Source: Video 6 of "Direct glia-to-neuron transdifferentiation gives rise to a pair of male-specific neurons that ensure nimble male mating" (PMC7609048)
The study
The authors study a pair of cells in the tail of C. elegans, how they develop in the two sexes, and whether they matter for male behaviour. Part of the work is close observation of mating, in which the male keeps his tail against the mate's body, searches for the vulva and tries to insert his spicules there.

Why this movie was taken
It belongs to the description of mating by wildtype males. Most mating assays used paralysed unc-51 hermaphrodites to make scoring easier; here the mate is a wildtype hermaphrodite that can move. Animals called wildtype carry a him mutation (him-5 or him-8) to provide males. No neuron is ablated. It is a single greyscale transmitted-light view with no fluorescent marker. Labels in the first frame name the male and the hermaphrodite; other worms can enter the field. The printed clock runs from 0 to 18 s; the legend says playback is 40 fps, sped up 2x. Scale is not stated.

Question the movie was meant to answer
How does the male move, and where does he place his tail along the mate's body, when the mate is free to move?

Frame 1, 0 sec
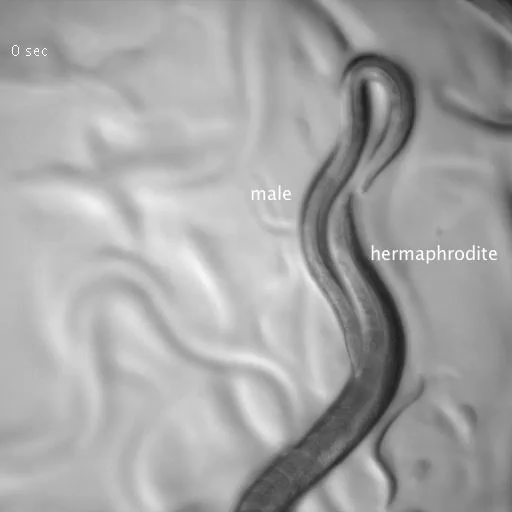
The system is a male's mating behaviour coupled to a partner who can move away. From other work, ray neurons in his tail sense contact, hook and postcloacal sensilla detect the vulva, and spicule neurons and muscles carry out insertion. Tail contact switches him to backing along her body, with a sharp ventral tail turn onto her other side when he reaches an end. A search or insertion attempt must therefore combine whole-body locomotion with continuous tail apposition. The movie tests how he manages this when her own body bends can shift his target; with no marker, only posture and contact can be followed, not neural activity.

At 0 s the pair is already in contact. The slender male lies alongside the tapered end of the thicker hermaphrodite, roughly matching her curve. One of his ends is pressed against her flank where her body widens; this is probably his tail, because it stays broad before narrowing abruptly and holds the contact. The rest of his body doubles back in a hairpin beyond her tip, leaving his probable head free beside that tip. The vulva and spicules cannot be resolved, so scanning, prodding and insertion remain open, as does his direction of travel.

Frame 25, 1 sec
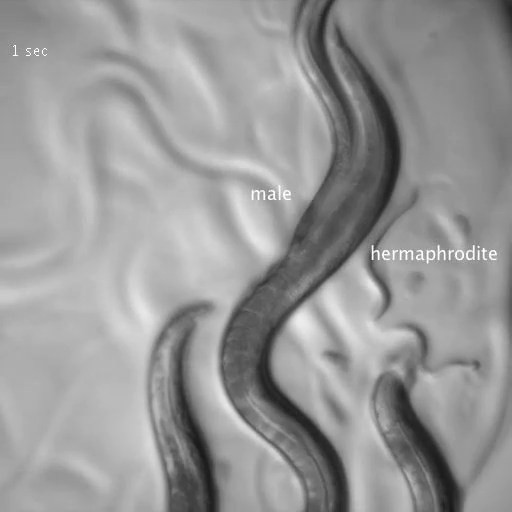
The male is now backing, with his tail leading, which settles the direction left open at 0 s and supports calling the pressed end his tail. Measured against the agar, the tail end advances along the hermaphrodite's flank while the free end draws up into the hairpin. The hairpin hardly shifts at first as his body slides through it, as expected if a reverse wave of body-wall muscle contraction drives him back along his own track.

The tail bends with her flank and opens no visible gap. In other work, ray contact sustains both backing and ventral tail pressing, acting through male-specific interneurons on the backward command neurons (PMC3618225), so touch is probably steering him here. She is not still: she slides about half a body width the same way, mostly in the first part of the interval. His tail travels roughly one and a half body widths, so he gains about one body width along her.

He is closing on her mid-body, where the bands across her are probably eggs in the uterus. A slight bump on the flank ahead could be the vulva, but no stop or insertion is visible. The two worm ends nearby have not disrupted the contact.

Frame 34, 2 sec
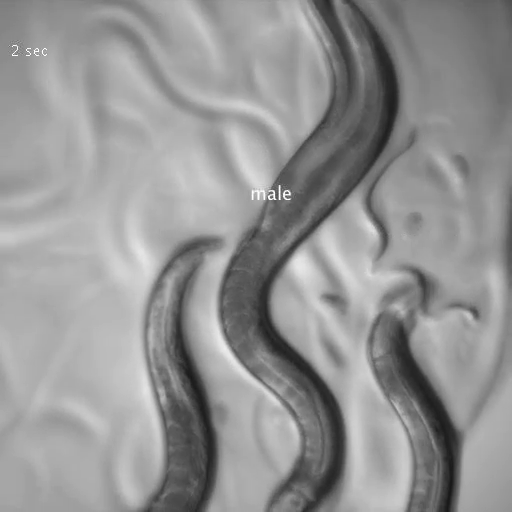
The male keeps backing along the hermaphrodite while she too slides, so he is tracking a moving partner. Against marks in the agar, which correct for recentring of the field, her egg-like bands and body shift away from the tapered tip while her bends stay nearly in place: she is crawling along her own track. His tail moves the same way but farther, so he still gains on her. If she is crawling forward, that tip is her tail; a rounded structure coming into view toward her other end, possibly a pharyngeal bulb, fits this.

His tail keeps its flank contact through her mid-body bend and is now beside the small bump. The bump moves roughly with her, which fits a vulva but does not prove it, since the edge of his fan could look similar. Ray-neuron feedback probably helps his backing and tail bending follow her. His tail has no clear turn, stop or spicule insertion yet; arrival alone does not show that his hook or postcloacal sensilla have detected the vulva.

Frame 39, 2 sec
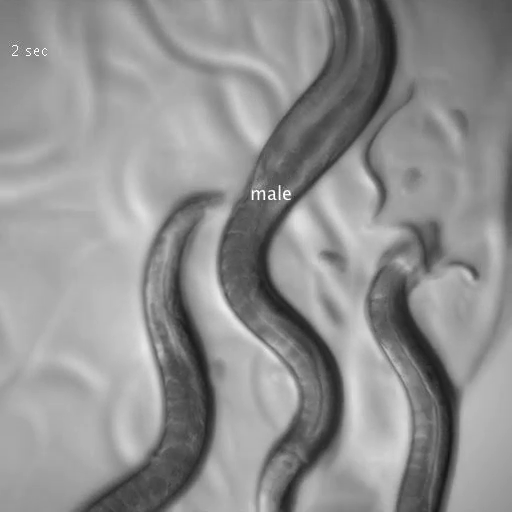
The male keeps his tail against the hermaphrodite's mid-body and is still backing slowly toward her head end, so contact continues rather than ending in a turn or a lasting stop. Measured against the agar marks, his tapering tail margin gains only a fraction of her body width along her flank, while her egg-like bands slide forward even less. Much of the larger apparent shift is recentring of the field.

Her rounded, pharyngeal-bulb-like structure is now fully in view, strengthening the reading that this end is her head and that she was crawling forward. She has not stopped: about a tenth of a body width in a third of a second is somewhat slower than before, along a track whose bends are nearly unchanged.

His tail still follows her curve without a visible gap, probably through ray-neuron feedback onto his tail and body-wall muscles. The bump has kept the same place on her body since the first second while he advanced along her by more than a body width, so it is hers and probably the vulva; the edge of his fan would have travelled with him. Nothing visible shows vulva recognition, prodding or spicule insertion.

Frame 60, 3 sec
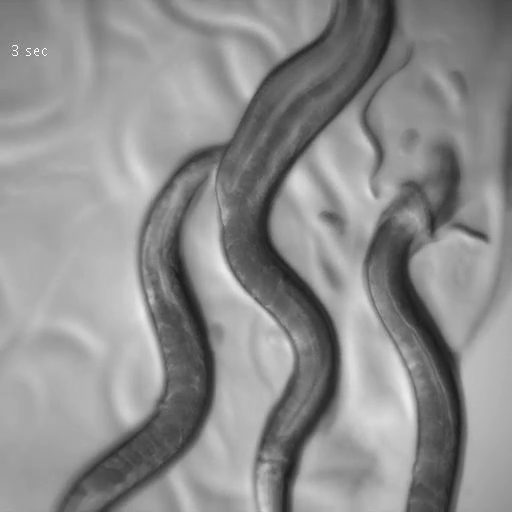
The male's tail now reaches the bump that is probably the hermaphrodite's vulva, as she keeps crawling forward without a break. Against the agar marks, she advances by about three quarters of a body width while her bends stay put. His tapering tail margin travels nearly twice as far, arriving at the bump at about 3 s and riding a little past it, to the outer side of her mid-body bend. He is therefore still backing faster than she is leaving, and conforming to her curve.

Continued backing with no turn suggests ray contact is still driving the scan; steady touch could let him match her speed without any separate signal of it, but that is a guess. The low step that now advances relative to her body is the edge of his tail. The earlier bump did not advance on her in this way, so it is now probably covered by his tail, which would bring his vulva-sensing sensilla close to their target.

A neighbour's tip now touches the pair beside his tail without dislodging him. No spicule insertion is visible.

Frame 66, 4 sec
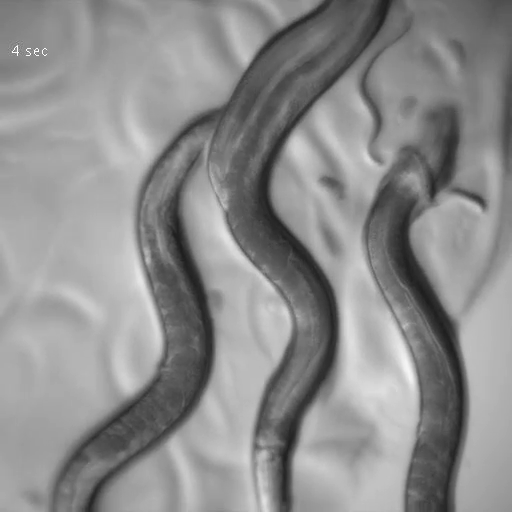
The hermaphrodite keeps crawling forward, and the male now roughly matches her instead of clearly gaining on her. Corrected for recentring against the agar marks, she advances by a little under a third of a body width while her bends stay almost in place. His tapering tail margin travels a similar distance, so it remains beside nearly the same part of her mid-body, still curved to her flank with no visible gap.

He is therefore still moving backward over the agar even though his scan along her body has slowed. Ray-neuron feedback probably maintains the contact. The change comes just after his tail rode over the probable vulva, as expected if the hook and postcloacal sensilla have begun to halt the scan. Her own crawling has quickened only slightly, so this is mainly his slowing, but the interval is too short to show a lasting hold.

The neighbour touching them barely moves against the agar, and the pair slides past it. No turn or spicule insertion is visible.

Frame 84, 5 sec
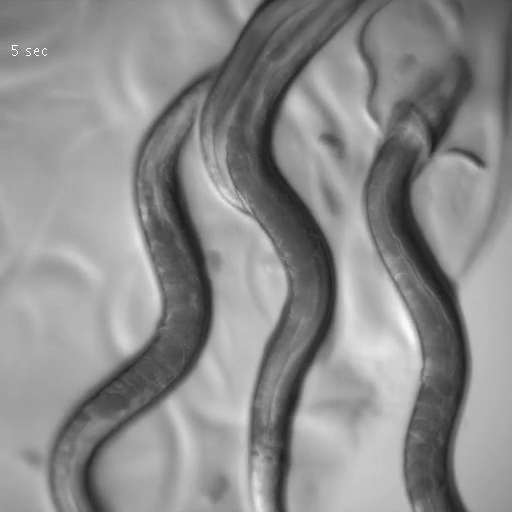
The male holds station on a moving partner while shifting his tail sideways, so that more of it now shows beyond her flank. Corrected against the agar marks, the hermaphrodite advances about two thirds of a body width along her track, and his tail tip backs about the same distance. It stays about a third of a body width beyond the probable vulva, extending the match seen in the last interval.

Over the same second, the thin margin at the outer side of her bend widens steadily into a translucent, tapering sheet with fine streaks, probably his fan and perhaps its rays. Tail muscles may be rolling or shifting the tail around her, perhaps to align its ventral sensilla with that flank, although her own crawling could also expose it.

The matched speeds at this site fit a vulva-triggered end to scanning: in other work the hook and postcloacal sensilla make the male pause at the vulva while his tail stays pressed on (PMC3618225). Contact-driven backing that happens to equal her pace is a weaker alternative. No insertion is visible.

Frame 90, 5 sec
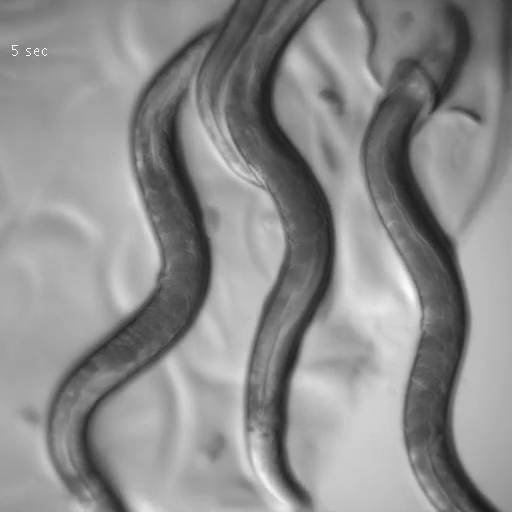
The male keeps pace as the hermaphrodite speeds up, with his tail still on her mid-body. Corrected against the agar marks, she advances about a third of a body width along a stationary track, half as fast again as in the previous second, and his tail tip moves the same distance the same way. Any gain along her body is too small to tell from measurement error, so his scan relative to her stays stalled although he is still travelling. A fixed backing speed that merely happened to equal hers would not have changed with her.

His translucent tail margin rounds the outer side of her bend and follows her flank without a visible gap. Fine streaks near its tip are now clearer, supporting the fan-and-ray reading. Ray input to tail and body-wall muscles probably keeps adjusting this fit as her curve passes beneath him.

Her anterior end begins to curve sideways, probably the next bend of forward crawling, so he has not stopped her. The match strengthens the case that he is holding at the vulva, though towing by a gripping tail could also produce it. No turn or spicule insertion is visible.

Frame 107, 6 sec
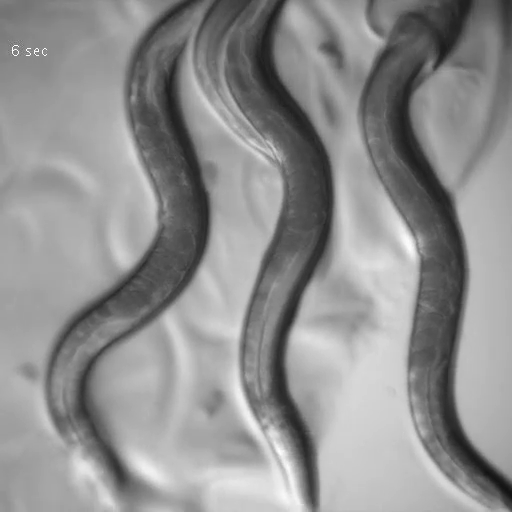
The hermaphrodite is steering into her next forward bend while the male at first backs along with her, then comes to a halt on the agar. Corrected against the agar marks, she advances by about two thirds of a body width along an almost stationary track, slowing toward the end. Her head, which had been curving to one side, swings back the other way, probably as dorsal and ventral muscles alternate to begin the next undulation. His contact therefore has not suppressed her locomotion.

His tail tip backs by about half a body width and stops at about 6.5 s, so by the end she is starting to draw the probable vulva ahead of him. The tip is leaving the outer side of one bend and entering the inner side of the next. The streaked, translucent tail margin straightens with her flank and opens no visible gap, probably because ray input keeps adjusting tail posture, though passive adhesion by the surface film could help.

He held the match across bends of changing curvature for about three seconds, but his backing has now ceased. No turn, prodding or spicule insertion is visible.

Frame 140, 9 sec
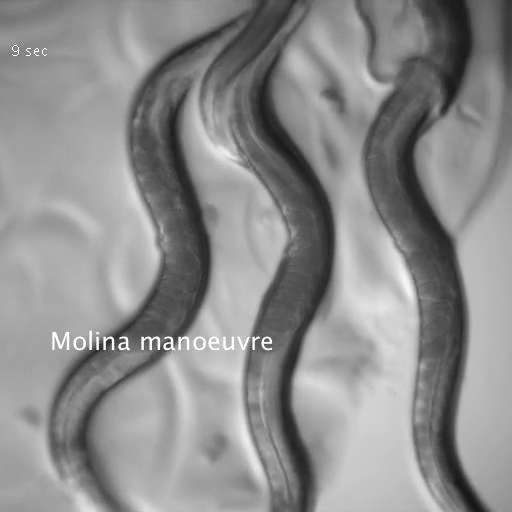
The male breaks off his hold and slides forward, taking his tail off the mid-body site he had been tracking. For about the first second his tail simply stays put on the agar while the hermaphrodite crawls on, so she pulls the site out from under him. Just before 8 s his tail starts to move over the agar toward her tail end, faster by 9 s, while her advance continues at a similar pace. This reversal is therefore his own movement, not just her leaving.

The separation uncovers a small streaked notch on her flank, which travels with her and resembles the notch on the neighbouring hermaphrodite. It is probably her vulva: it lies at the same place on her body as the bump he approached at 1 to 2 s, and during the long match in speed his tail tip lay about a third of a body width past it. That match now reads better as holding at the vulva than as chance.

The authors label this a "Molina manoeuvre" from 7 s. His motor circuit has probably switched from reverse to forward drive, perhaps to reposition after failing to insert, though no failed insertion was resolved. His fan still touches her flank, about two body widths behind the notch; no return is visible yet.

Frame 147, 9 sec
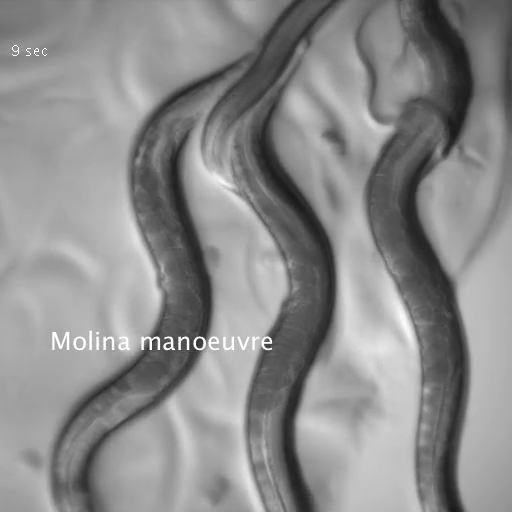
The male continues his withdrawal from the vulva: he slides forward toward the hermaphrodite's tail end while she crawls the other way, so both animals now widen the gap. Corrected against the agar marks, the tip of his fan retreats by a little under a quarter of a body width, while her body, carrying the probable vulval notch and the egg-filled region, moves forward by a little over a quarter. Fan and notch end up about two and a half body widths apart, and her movement adds slightly more to the separation than his does.

The fan nevertheless stays on her flank, with its streaked edge still meeting her cuticle. He is therefore leaving the site without releasing his mate, probably by combining forward body-wall drive with maintained ventral tail pressing. That contact would give him a continuous path back along the same side, whereas a detached tail would have to find her again. The shift is steady, with no return to backing and no tail turn yet. Spicules remain unresolved.

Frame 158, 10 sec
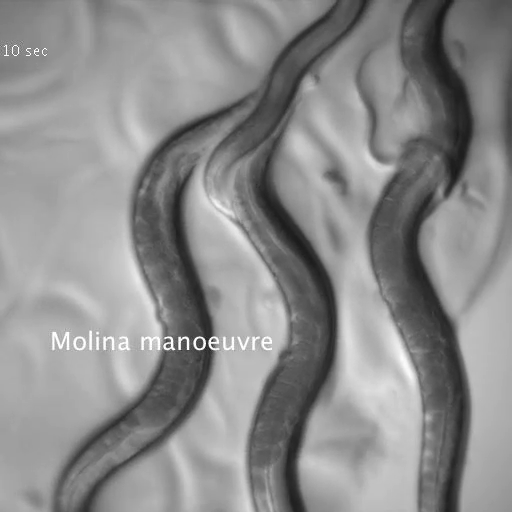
The male keeps driving forward, away from the probable vulva, but both animals have slowed, and she now contributes at least as much to the widening gap as he does. Corrected against the agar marks, his fan tip retreats toward her tail end by about a fifth of a body width, most of it early, while her vulval notch advances by about a quarter. Fan and notch end up about three body widths apart.

The rest of his body slides along nearly its own earlier track, as expected for forward body-wall drive rather than a sideways pull-off. The fan edge still meets her flank at its rounded tip, so ventral tail pressing probably continues while the direction of locomotion has changed. That separation of tail posture from body drive is what lets him withdraw without abandoning her.

The retreat is easing but has not switched back to reverse. Her slowing should make a return easier, but nothing shows that he caused it.

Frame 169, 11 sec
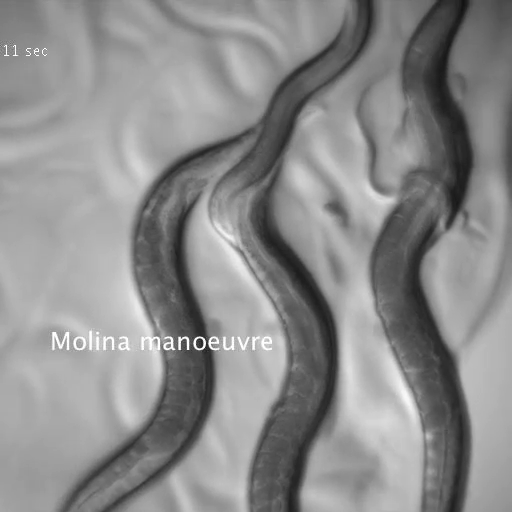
The male's withdrawal has almost run out, and the hermaphrodite now does most of the separating. Corrected against the agar marks, his fan tip shifts by no more than about a tenth of a body width toward her tail end, although his body ahead of it still creeps forward. Her vulval notch advances by a little over two fifths as she crawls faster again. The gap is now nearly three and a half body widths; the earlier hint that she was slowing has not held.

The streaked fan still curves over her flank and its tip opens no gap, so ventral tail pressing probably persists through the whole retreat. Because her flank slides past the pressed fan without carrying it along, the contact is a sliding one and does not by itself tow him. Her tapering tail now lies alongside the rear of his body, which leaves less of her behind the fan. If both keep going he risks running off her, so the slowing could precede a reversal, but no reversal has begun.

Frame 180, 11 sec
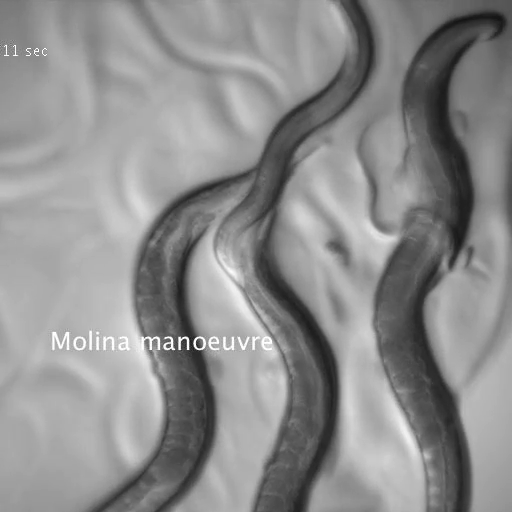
The male's fan is now nearly at rest on the agar, and almost all of the widening gap is the hermaphrodite's crawling. Corrected against the agar marks, his fan tip shifts by less than a tenth of a body width, while his body ahead of it still creeps slowly forward. He has therefore not switched back to reverse; a very slow forward drive is fading toward a pause.

Her vulval notch advances by about two fifths of a body width, so the gap still grows, to nearly four body widths. To return while she keeps crawling, he must back faster than she leaves.

His streaked fan stays curved over her flank close to her tapering tail, so ray contact could support renewed backing, as in other work. A neighbour's tail lies beneath his rear body without dislodging him. No tail turn is visible.

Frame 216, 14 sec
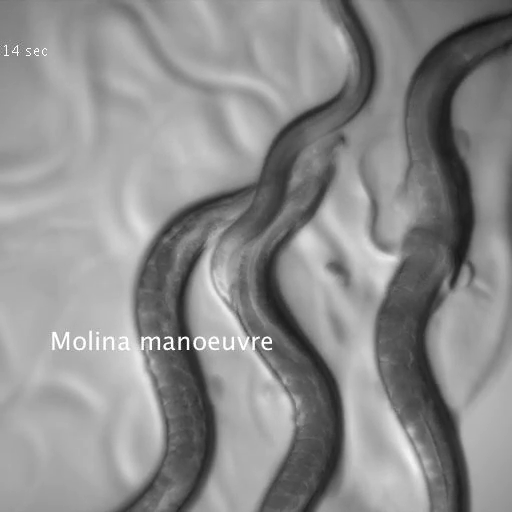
The hermaphrodite changes direction, and about a second later the male does too, so the vulva starts coming back toward him. Corrected against the agar marks, her forward crawl ends and reverses at about 12.6 s. By 14 s her probable vulval notch has slid tailward along her own track by almost one and a half body widths, while her tapering tail pushes out beside his rear body. Her motor circuit has probably switched from forward to backward drive; male contact, a neighbour or a spontaneous reversal could be the trigger.

The male keeps creeping forward until about 13.5 s, then reverses sharply, and his fan backs by about a quarter of a body width. Her reversal therefore precedes his; her body sliding the other way under his rays might have helped trigger it, but the order alone cannot show that.

The fan-to-notch distance falls from nearly four body widths to a little over two, mostly through her movement. His streaked fan still curves over her flank, so maintained tail pressing lets her body slide past his sensory rays without breaking contact. No vulva contact or insertion is visible.

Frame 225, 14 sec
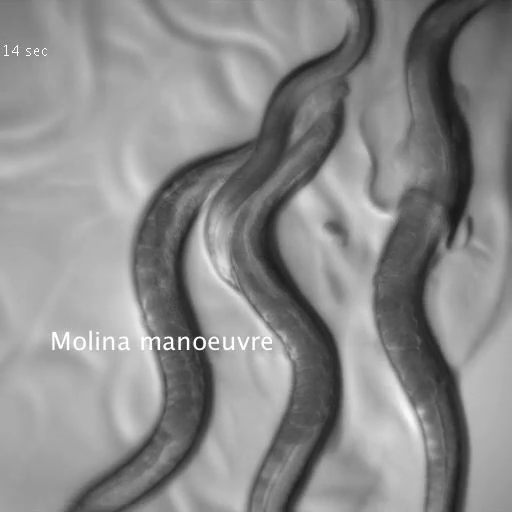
The male keeps backing, now steadily, so he and the reversing hermaphrodite converge on the vulva. Corrected against the agar marks, his fan tip advances along her flank by about a third of a body width. Her probable vulval notch slides tailward by about half, and her tapering tail pushes back beside him. The gap shrinks to about one and a half body widths, with her share still the larger.

The outward leg of the manoeuvre thus ended in a pause before forward body-wall drive gave way to reverse. Ray contact probably supports the backing, through the same touch-driven pathway as the first scan.

His streaked fan bulges farther past her flank while its tip stays against her, so he returns on the same side without a tail turn. He has not reached the notch, and no insertion is visible.

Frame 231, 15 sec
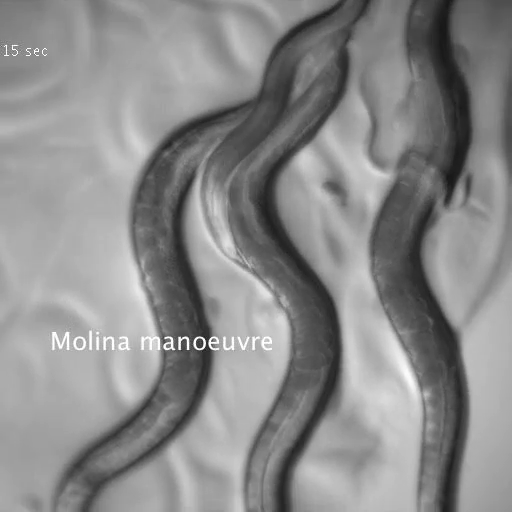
The male keeps backing while the hermaphrodite keeps reversing, so the gap between his tail and her vulva closes from both sides, and faster than before. Corrected against the agar marks, his fan tip advances by a little over a third of a body width along her flank, and her egg-filled region and probable vulval notch slide tailward by nearly a third. A little less than one body width now separates fan from notch, with his movement contributing slightly more than hers.

The approach is steady, which supports a sustained return to reverse body-wall drive rather than brief creeping after the pause. His streaked fan bows outward around her bend, but its narrow tip stays flush with her cuticle, so ventral tail pressing probably still guides him along the flank he left by. Maintaining that contact has spared him a new search or a turn. He has not slowed as he nears the notch, so vulva recognition is not yet evident, and no insertion is visible.

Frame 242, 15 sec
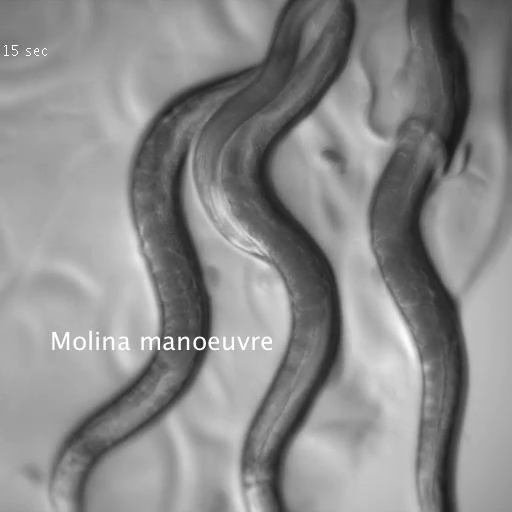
The male has backed far enough to bring his tail to the probable vulva, completing the return leg of the manoeuvre. Corrected against the agar marks, his fan tip advances by roughly two thirds of a body width, while the hermaphrodite's egg-filled region slides tailward by nearly half. Together these close the remaining gap. The notch, still exposed just ahead of his tip at first, can no longer be seen separately and is probably beneath the fan.

He has regained the target by the same flank and without a tail turn, with his streaked fan still flush against her around the bend. Ray contact probably guided him this far; his hook and postcloacal sensilla should now be close enough to detect the vulva and stop the backing, as in other work. His advance may ease at the very end, but too slightly to show recognition. She is still reversing, so he would have to match her in order to hold position. No prodding or spicule insertion is visible.

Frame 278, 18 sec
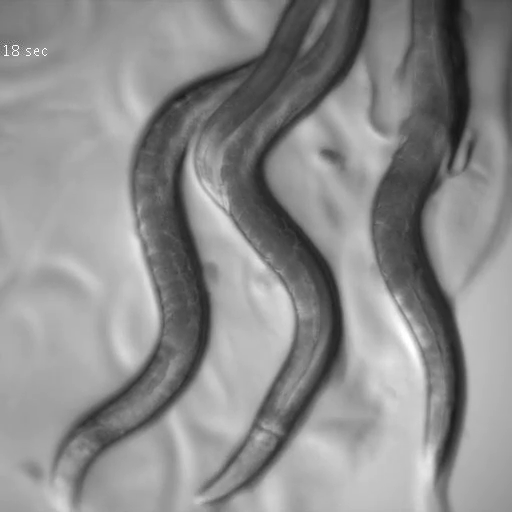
The male now stays locked to one site on the hermaphrodite's flank as she reverses and then turns forward again, the strongest evidence so far that he has recognised the vulva. On arrival, at about 16 s, his tail flips within a fraction of a second from backing toward her head to travelling tailward with her. Measured against the agar marks, she slides tailward by about one body width until about 17.4 s, then advances by just over a quarter. His fan tip follows in both directions, staying a fifth to two fifths of a body width past the notch's place on her, much as in the first hold.

Contact-driven backing alone would have carried him on toward her head, so hook and postcloacal input has probably halted the scan, as in other work (PMC3618225). He may match her by switching drive, or her body may partly tow him. Tail pressing alone did not tow him during the withdrawal, when she slid freely past his fan, so towing would need an extra grip, such as hook or spicules at the vulva.

The authors' manoeuvre label disappears during this hold, which fits a completed return. The hold is compatible with prodding or insertion, but no spicules are resolved, so successful insertion remains unproven.

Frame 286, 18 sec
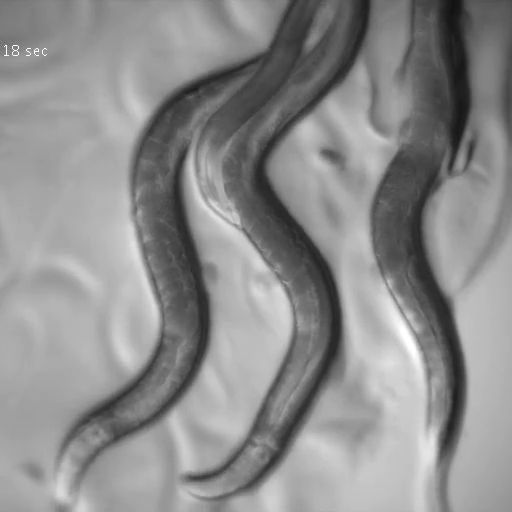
The male holds his place at the probable vulva as the hermaphrodite, now clearly crawling forward, carries it away. Against still agar marks, she advances by a little over a quarter of a body width, and his fan tip travels about as far along the same flank. Any gain on her is within measurement error, so his tail backs over the agar without resuming his scan. Her head curls sideways into the next bend, showing that his contact has not stopped her locomotion.

More of his translucent, streaked fan becomes visible beside her inner bend, while its tip stays flush with her cuticle. Tail muscles may be rolling or pressing the fan, though her changing position could also expose it. Hook and postcloacal input probably keeps him at the site, with reverse drive matching her pace; towing by a tail gripping at the vulva remains possible.

The clip closes with target-holding on a moving mate, but without resolvable spicule insertion.

